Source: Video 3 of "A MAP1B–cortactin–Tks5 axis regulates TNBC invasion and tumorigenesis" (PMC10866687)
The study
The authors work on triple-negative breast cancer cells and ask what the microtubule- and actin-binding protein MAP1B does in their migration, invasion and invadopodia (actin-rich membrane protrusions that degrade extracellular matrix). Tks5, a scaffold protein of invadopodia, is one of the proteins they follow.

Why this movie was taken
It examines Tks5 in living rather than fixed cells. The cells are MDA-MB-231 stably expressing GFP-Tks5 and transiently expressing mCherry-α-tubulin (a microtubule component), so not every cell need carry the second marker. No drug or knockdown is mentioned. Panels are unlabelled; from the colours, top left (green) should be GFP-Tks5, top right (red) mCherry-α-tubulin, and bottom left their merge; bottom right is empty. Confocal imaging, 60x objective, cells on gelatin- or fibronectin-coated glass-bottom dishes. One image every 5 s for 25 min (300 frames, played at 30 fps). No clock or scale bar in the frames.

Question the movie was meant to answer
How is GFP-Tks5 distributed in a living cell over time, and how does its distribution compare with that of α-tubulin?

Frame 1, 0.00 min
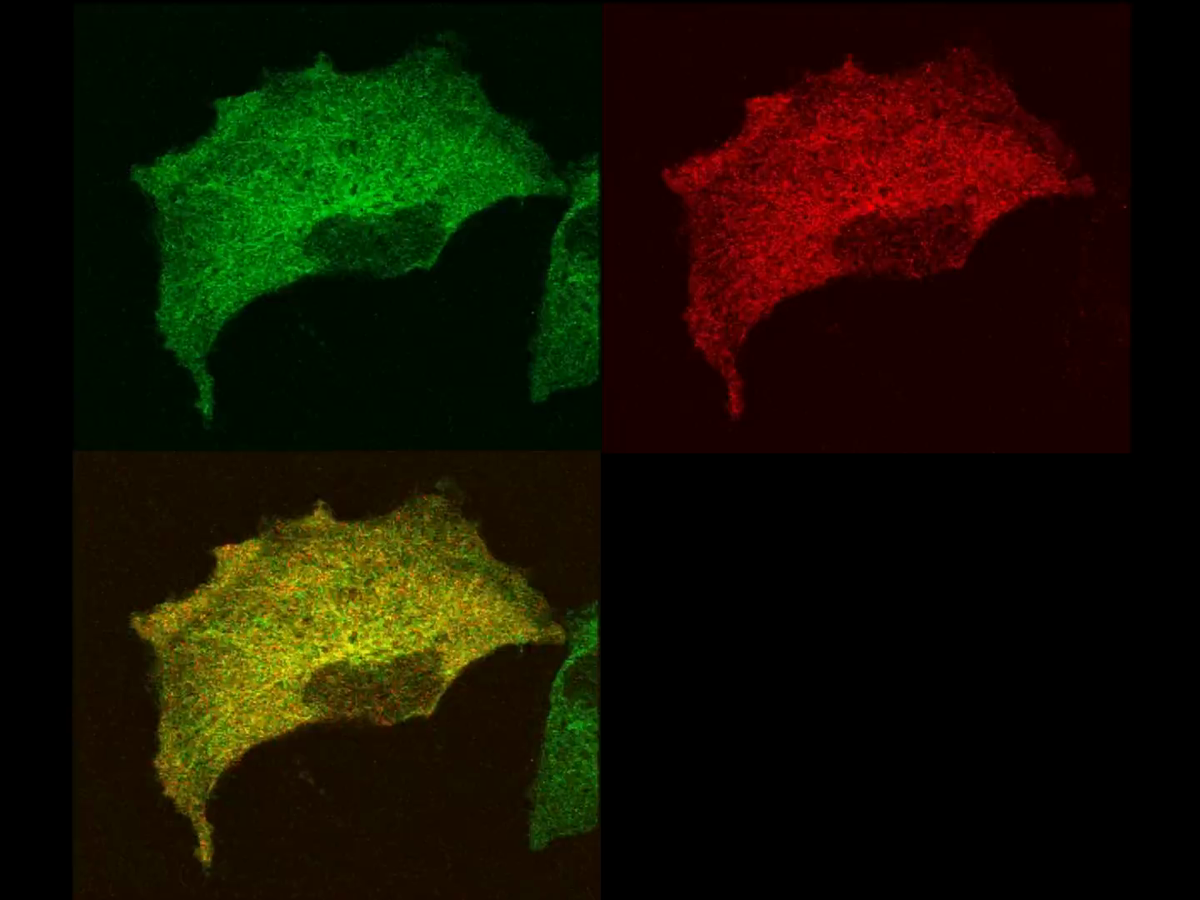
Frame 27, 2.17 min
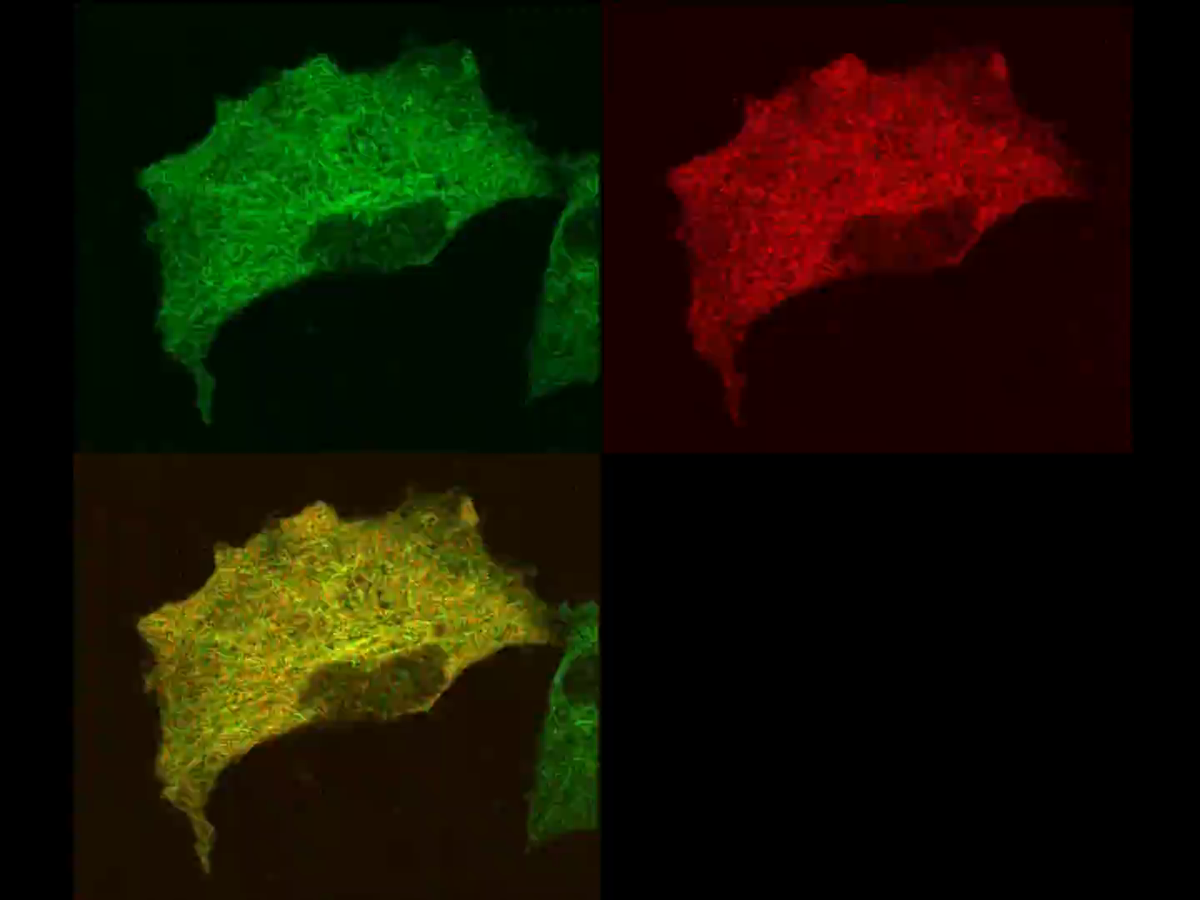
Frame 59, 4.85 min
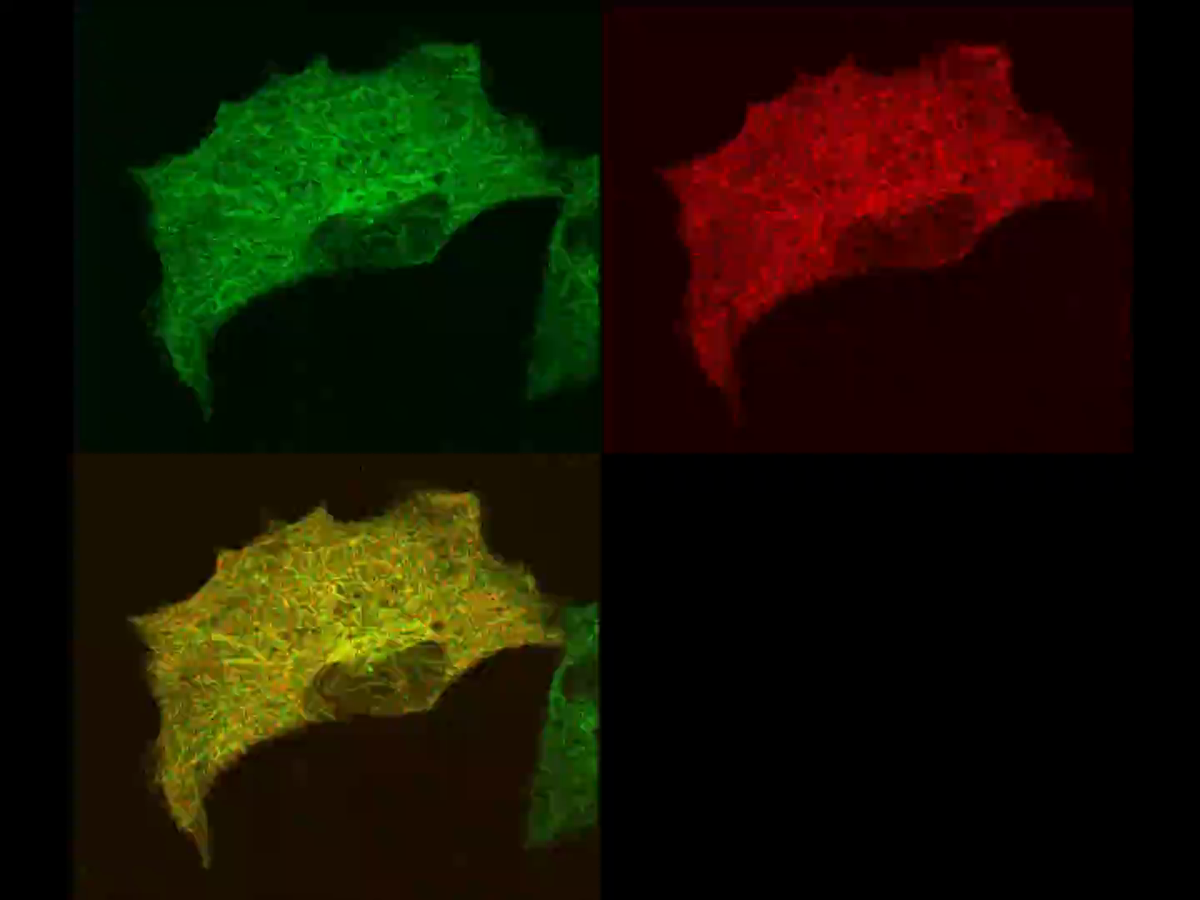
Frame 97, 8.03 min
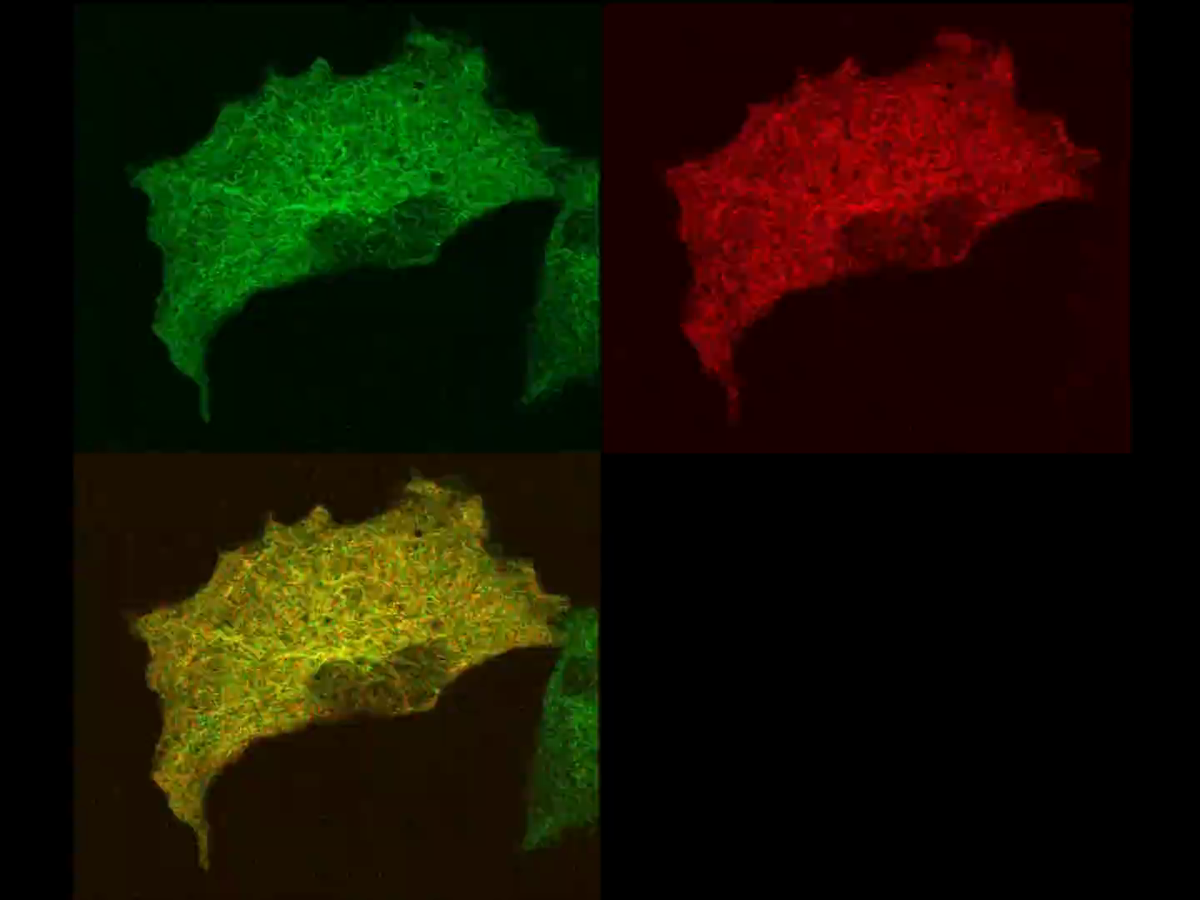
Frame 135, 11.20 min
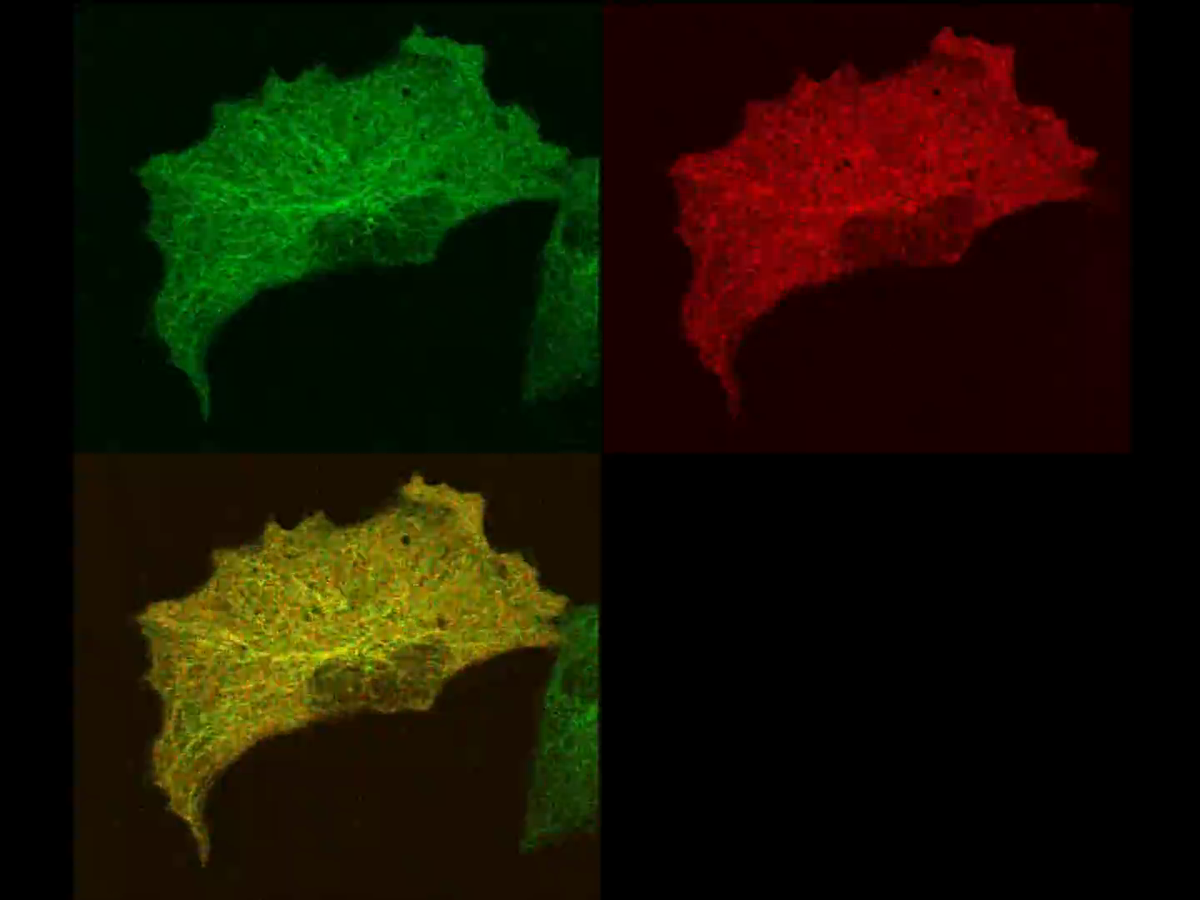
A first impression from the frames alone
Much of the fibrous Tks5 follows a microtubule aster and rearranges with it. Seen: Tks5 strands coincide with α-tubulin strands from the start. Both markers gain the long strand at about 15-18 min, lose it by about 20.7 min, and share the fan over the nucleus at the end. The neighbour has fibrous Tks5 almost without mCherry-tubulin, so neither bleed-through nor tubulin overexpression is needed to explain the fibres. Established: Tks5 is known mainly as a membrane and actin scaffold of invadopodia. Inference: microtubules may hold a large Tks5 store away from invadopodia, perhaps through a linker such as MAP1B. GFP-Tks5 overexpression could exaggerate this.

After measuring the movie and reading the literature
Invadopodia protein Tks5 follows rearranging microtubules
In the one living breast cancer cell that carries both markers, the fibrous part of a tagged invasion protein, Tks5, lies along microtubules and moves as they move, which is what the paper that published the movie already concludes.

What the movie cannot test comes first: no microtubule drug, no photobleaching and no endogenous tag was used, and only one cell carries both markers. The claim is therefore about 1 of 1 doubly labelled cell.

Tks5 is best known as a scaffold of invadopodia, where it links membrane lipids to actin assembly. In this cell its fibrous fraction follows microtubules. After registering the panels, fine structure correlates in 300 of 300 frames (median r 0.37, displaced panels about zero) and in 32 of 32 interior tiles. Fifty-seven per cent of strong Tks5 ridges lie on or beside strong tubulin ridges, against 23.5% by displacement. Organelles that exclude both markers contribute, because dark valleys coincide too, but masking them leaves the ridge correlation at 0.53 against 0.09. The two arrays also change together: with constant structure removed, correlation peaks in the same frame and fades within about four minutes, equally in both directions, and kymographs show shared strands.

Three parts of the first reader's account are weaker. The long strand is present by 12.5 min and faintly visible at 20.7 min, so its gain and loss are not sharp. The neighbour limits green-to-red leakage to about 6%, too little to matter, but its Tks5 is mainly a network around dark holes with few strands, so alone it does not rule out red-to-green leakage. Strands in Video 4, a cell for which no mCherry is described, argue against that instead. And 'a large store' is unsupported: local excess is about 5% of interior GFP by a crude measure, and about 43% of strong Tks5 ridges do not meet strong tubulin ridges.

The source says the main point itself. It cites Video 3 for tubular Tks5 in living cells, prints this cell with arrowheads in Fig. S5C and calls Tks5 a novel microtubule-associated protein. It adds endogenous Tks5, proximity ligation, mutants and MAP1B knockdown, which lowers overlap while microtubules remain but leaves Tks5-tubulin proximity unchanged. Wild-type Tks5 is not seen on microtubules after PFA fixation, which the authors cannot explain.

The storage idea remains inference. The paper's model is that MAP1B-supported association protects Tks5 from autophagy. What is left as new is only a time-resolved measurement of a published finding, so novelty and interest are low.

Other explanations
1. Green-to-red bleed-through: bounded at about 6% by the neighbour. Adding 6% of green to a displaced red panel moves r only from -0.05 to 0.005, against 0.64 in the real 5-frame data. About 1% as main cause.
2. Red-to-green bleed-through: not directly testable, since no cell carries mCherry alone, and the neighbour's strands are too poor to exclude it alone. Against it: strands in Video 4 without mCherry and on fixed-cell microtubules. About 3%.
3. Shared exclusion by organelles, or cell thickness: dark valleys do coincide (51% against 23%), so it contributes, but ridge r outside valleys hardly drops (0.53). About 3% as sole cause.
4. Video compression: separate panels, displaced controls near zero. About 1%.
5. Vesicles, ER or another filament aligned with microtubules: not excluded by the movie; proximity ligation and mutants argue against it as main cause. About 5%.
6. GFP-Tks5 overexpression exaggerating the amount: open, raised by a referee. Endogenous Tks5 also co-localises after methanol, though the authors call their antibody 'not so good' for immunofluorescence.

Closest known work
PMC10866687 (opened; the source) is the nearest: same cell, same claim, stronger tests in fixed cells. Left over here: only the time-resolved correlation and lag measurement.
PMC12699180 (opened by keyword): Tks5 interactome; microtubule-associated proteins including MAP4; no live Tks5 array in the passages returned.
PMC5201011 (opened by keyword): Rab40b-Tks5 and vesicle targeting; tubulin only as marker of mature invadopodia in the passages returned.
PMC4380437 (abstract opening only, not opened): Tks5 appears to localise exclusively to invadopodia, the older view.
Iizuka et al. 2021 (Tks5 endosomes on microtubules): known only through the source's Discussion; search did not find it.

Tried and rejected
Misregistration, saturation, static background and compression; green-to-red bleed-through by simulation and shared dark valleys by masking were rejected as main causes. Sharp gain and loss times of the long strand were not upheld. My first report leaned on strands in the neighbour; closer inspection made that weak, so it is no longer used to exclude red-to-green bleed-through alone. A lead or lag was looked for and not found. White noise as coherence control is not blur-matched, so coherence values are only descriptive. Two attempts to crop Fig. S5C missed all or part of it.

